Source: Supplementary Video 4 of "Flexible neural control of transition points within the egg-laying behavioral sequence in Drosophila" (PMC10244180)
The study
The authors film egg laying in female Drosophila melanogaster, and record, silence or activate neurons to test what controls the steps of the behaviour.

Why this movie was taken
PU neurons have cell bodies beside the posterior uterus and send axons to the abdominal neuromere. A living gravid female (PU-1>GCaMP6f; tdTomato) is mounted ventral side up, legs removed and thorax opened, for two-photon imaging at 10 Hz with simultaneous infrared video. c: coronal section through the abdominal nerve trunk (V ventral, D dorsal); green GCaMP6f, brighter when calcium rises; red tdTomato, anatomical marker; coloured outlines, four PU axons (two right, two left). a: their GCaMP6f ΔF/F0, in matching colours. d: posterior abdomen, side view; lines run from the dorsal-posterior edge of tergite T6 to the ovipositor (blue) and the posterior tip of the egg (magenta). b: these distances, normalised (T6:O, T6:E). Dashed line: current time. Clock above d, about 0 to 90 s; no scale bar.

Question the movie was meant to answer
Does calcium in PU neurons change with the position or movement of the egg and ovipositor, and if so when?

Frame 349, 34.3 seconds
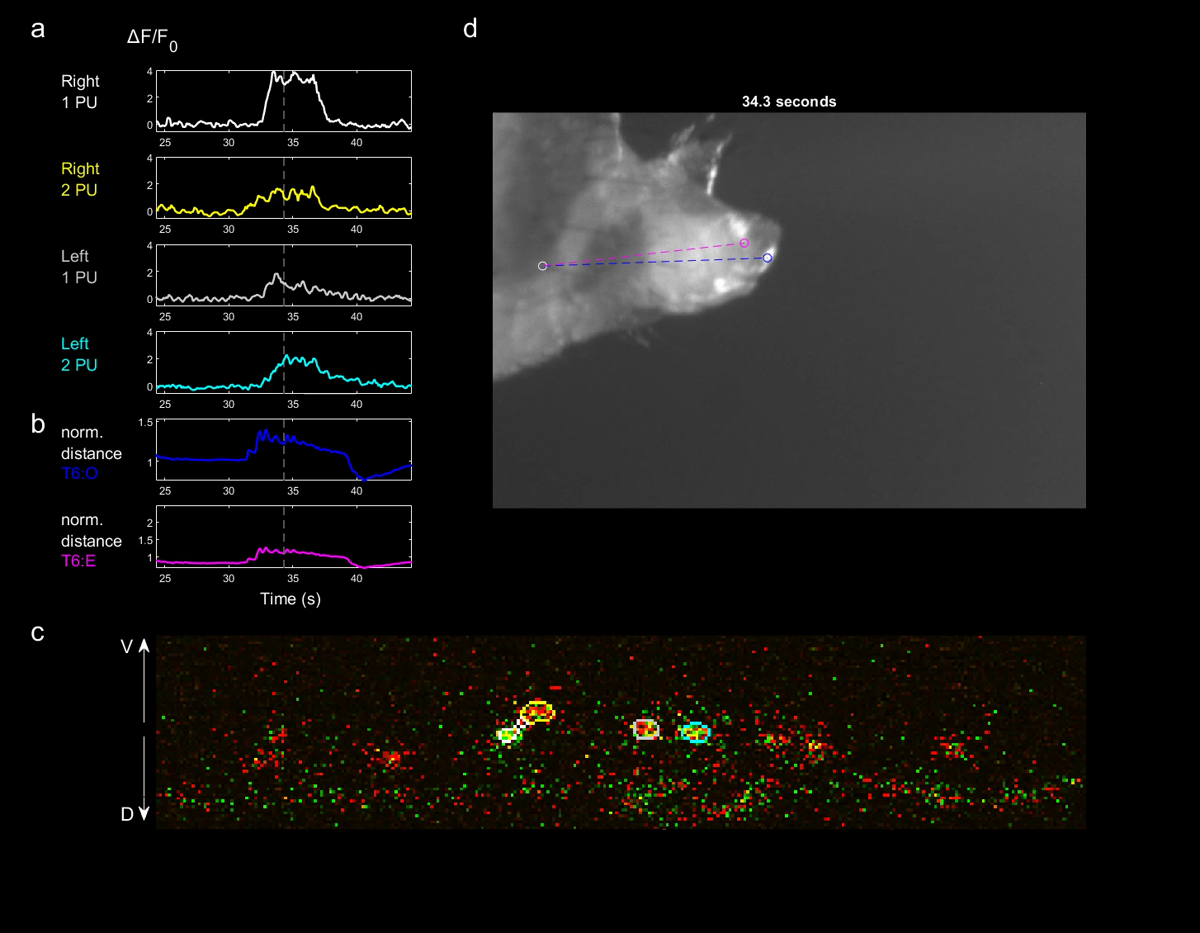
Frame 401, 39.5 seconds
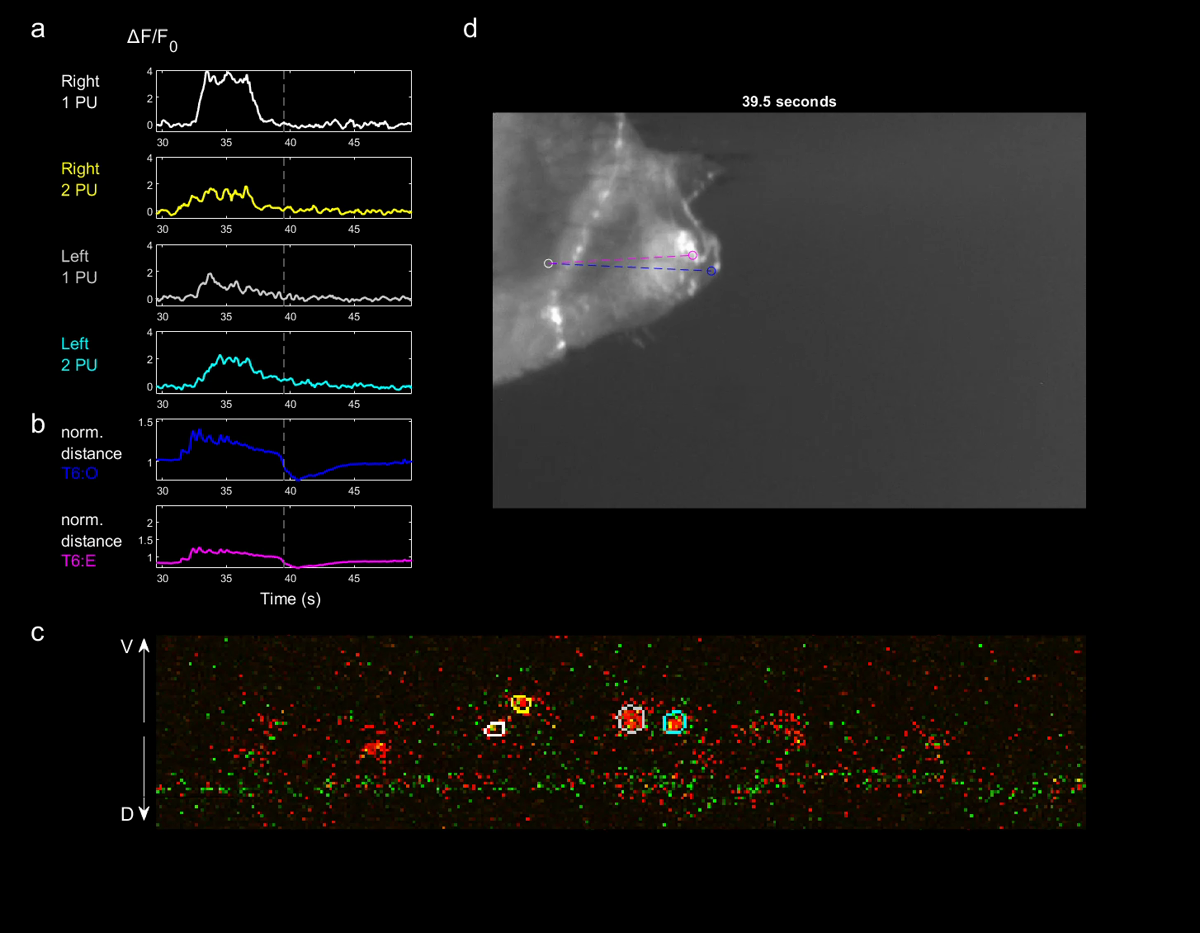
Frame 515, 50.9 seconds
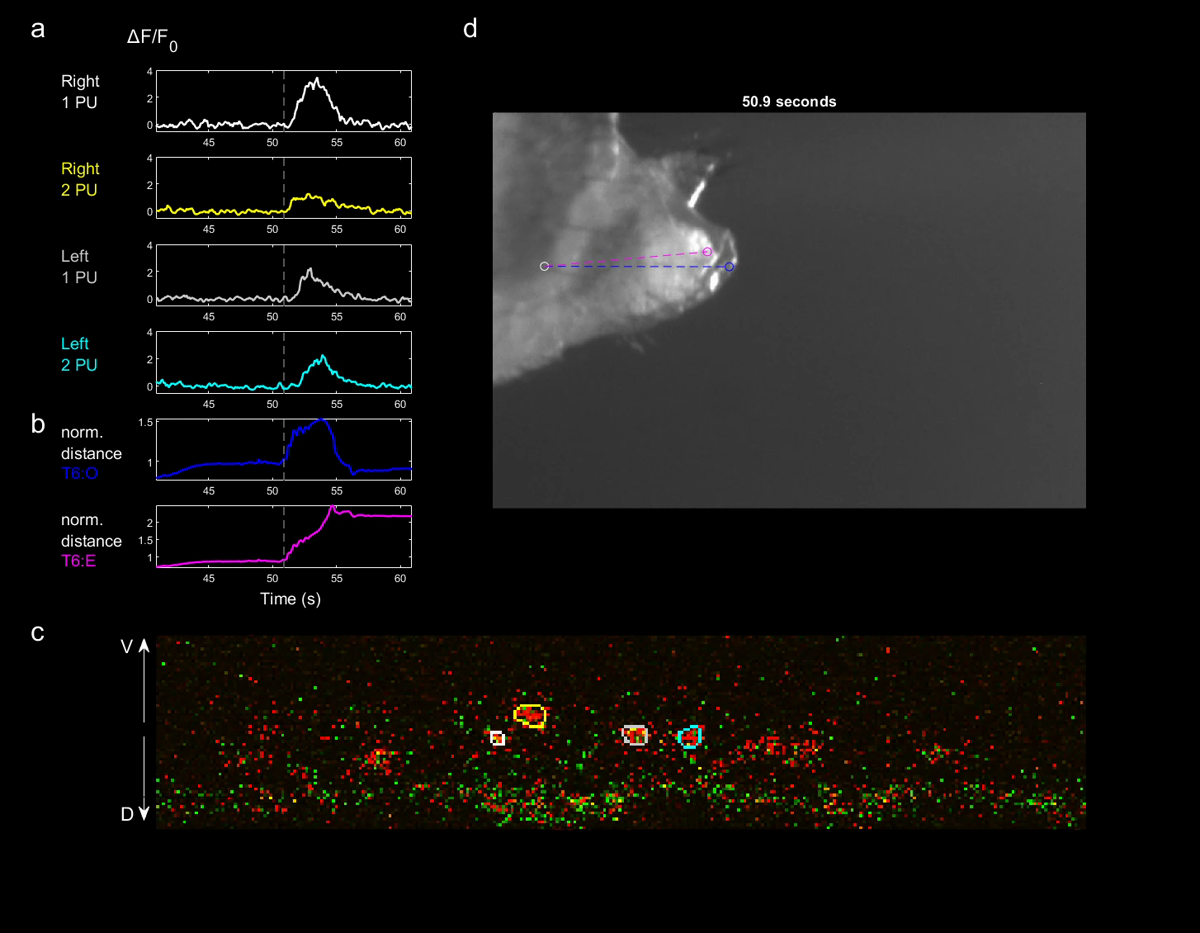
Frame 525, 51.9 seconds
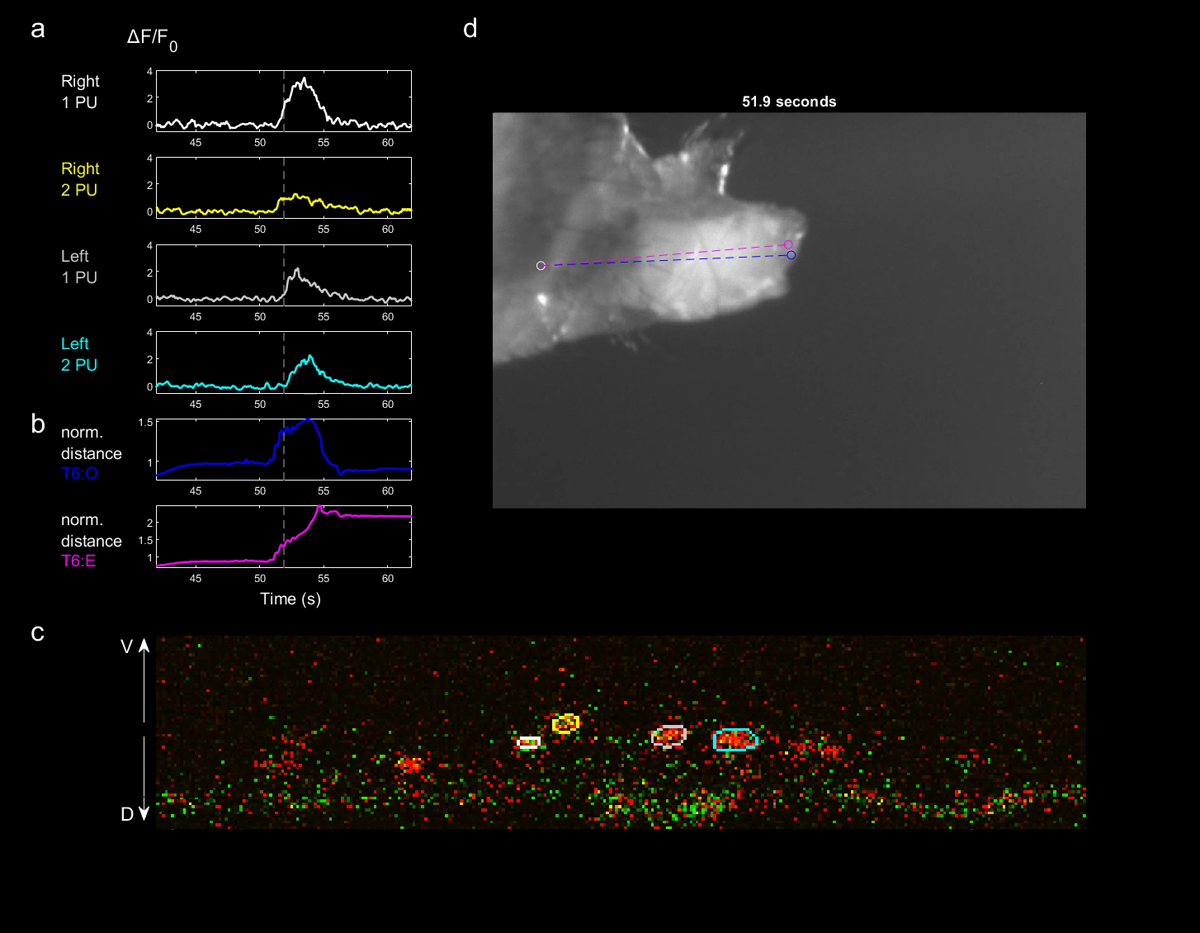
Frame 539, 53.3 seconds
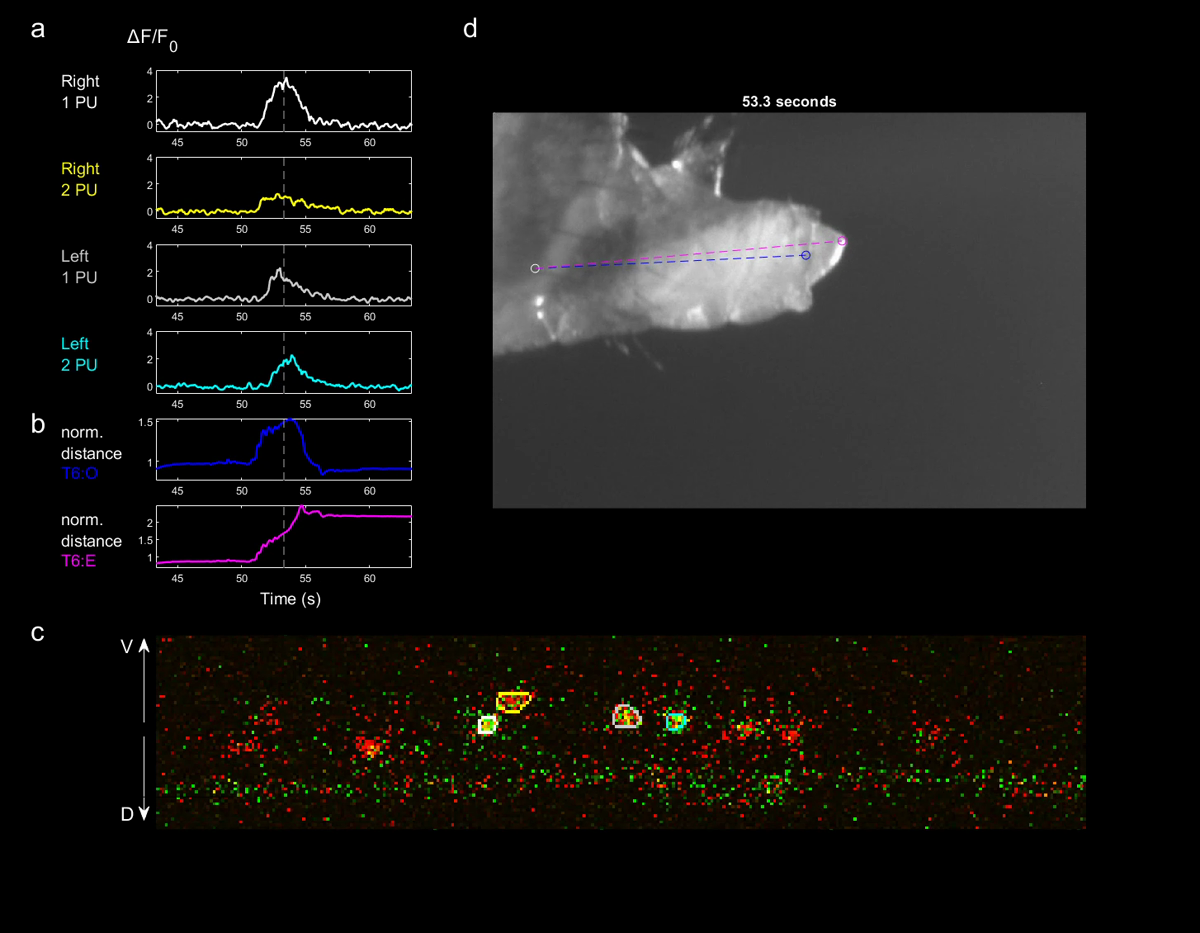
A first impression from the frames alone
The failed push seems to leave the egg seated closer to the outlet, like a ratchet. Seen: before the failed push the T6:O and T6:E markers end well apart in every sampled resting or weak-push frame (clock 0.1-30.7 s). During the push the gap narrows by roughly a third or more (33.5-35.9 s). It then stays narrow, at little more than half its earlier size, through retraction and the whole rest (39.5-50.9 s), although the ovipositor is back near its resting length. The next push closes the remaining gap within about a second and delivers the egg. Inference: the failed push may have re-seated the egg or changed the fit of the outlet around it, making the next push easier. The notes treat this interval as a simple return to rest. Against a general rule, the strong push before the movie left a wide gap by 0.1 s, so not every large push ratchets the egg.

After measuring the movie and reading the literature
One failed push left the egg nearer the outlet
After one of four failed laying attempts we could follow, the egg came to rest about 45% closer to the fly's retracted egg-laying tip and stayed there for about 12 seconds, but other eggs are laid without this step, so it is not shown to work as a ratchet.

The claim that a failed push makes the next one easier could not be tested across flies, and the tests that could be run went against it. The observation beneath it holds.

A fly that fails to expel an egg usually draws it back. In this movie the gap between ovipositor and egg tip was 32-38 px for the first 31 s, weak pushes included. The strong failed push brought it to about 20 px, and it was still 18-21 px in the late rest, until the next push at about 51 s. About half of the change is a shorter ovipositor and half a more caudal egg. At equal ovipositor extension the gap still falls from 35 to 20 px, though on only seven later frames. A measurement that ignores the markers falls from 41.5 to 24 px (kymograph). Cuticle landmarks moved together by 3-4 px forward, opposite to the egg, with almost no vertical shift. Marker error and whole-abdomen roll are therefore unlikely; folding of the outlet is not excluded by one side view.

How often does it happen? Four failed strong pushes could be followed. The push just before the movie reset. The first push in Supplementary Video 5 reset (normalised gap 0.44 to 0.42). The second left a gap of 0.30, but its ovipositor stayed partly out (1.23 instead of about 1.0), so it is not a clean repeat. A retained advance after full retraction is thus 1 of 4.

Nor does a narrow gap seem to decide success. The pre-movie push closed the full gap in about 0.4 s and still failed. Fig. 8e-f shows eggs completely expelled from a wide resting gap. In Fig. 5h the mean gap before complete and incomplete expulsions differs little, by eye.

The simplest account is that the egg can come to rest at more than one depth. What held it here, friction, muscle tone or folded membrane, is untested. Polarised scales are known on the oviprovector but not tested in this role. In this one event the four PU axons were at baseline while the egg lay in the advanced position.

The source plots the step in Fig. 5g but describes the egg as retreating into the uterus. Extended Data Fig. 10 and Supplementary Fig. 4 do not resolve it. Searches found no report of a retained advance. Event-by-event T6:O and T6:E traces for the eight flies would decide whether it recurs and matters.

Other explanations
1) Ratchet that eases the next push (0.1). For: delivery followed, in 1 of 1 retained-and-retracted case. Against: the pre-movie push closed its full gap in about 0.4 s from the wide position and still failed; Video 5 push 1 closed about 72-79 px within about 1 s and failed; Fig. 8e-f shows complete expulsion from a wide resting gap (about 0.35-0.5 by eye; 1 example and a population mean). A narrow gap is not necessary and gap closure is not the limiting step.
2) Ovipositor folding or incomplete re-extension with the egg barely moved (0.2). For: T6:O falls 8 px; strong abdominal contraction near 39-41 s. Against: the gap narrowed before that contraction; T6:E rises 8.7 px.
3) Abdomen roll or tilt (0.1). For: one view; reflections change shape. Against: landmarks translate together with dy at most 1 px and little change of appearance. Internal roll of the egg itself is not excluded.
4) Marker jump (0.03). Against: image edges agree.
5) Sustained motor tone holding the egg down (0.3; a mechanism compatible with the best reading, favoured as a possibility by Video 5, where the ovipositor stayed partly out). No muscle signal recorded; untested.

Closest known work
Nearest: PMC10244180 (source, opened): incomplete expulsions and repeated burrow cycles, and the trace itself. Left as new: only the remark that in one event the egg did not fully return.
PMC9331688 (opened): polarised oviprovector scales likely to aid egg transport, in D. melanogaster confined to the distal opening; function stated unclear, no egg tracked.
PMC6549446 (opened): egg pushing in bouts; no internal resting position in the passages read.
PMC10713638 (opened): egg pushing and expulsion, abdominal ganglion neurons; none either.
PMC10356611 (opened): GCaMP eggs imaged through the cuticle; no retained advance in the passages read.
Searches in checks found none.

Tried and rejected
Markerless edges with lower thresholds failed by catching background; a higher threshold was used. T6 ring tracking in Video 5 failed; panel b was digitised instead, which weakened my first reading that Video 5 push 2 was a repeat. Zero values near 5.2 s in the Video 5 trace are detection failures. A deeper excursion leaving a bigger residual: rejected, as two pushes that brought the egg level with the ovipositor reset while the Video 4 push never closed the gap. Micrometre conversion not relied on.

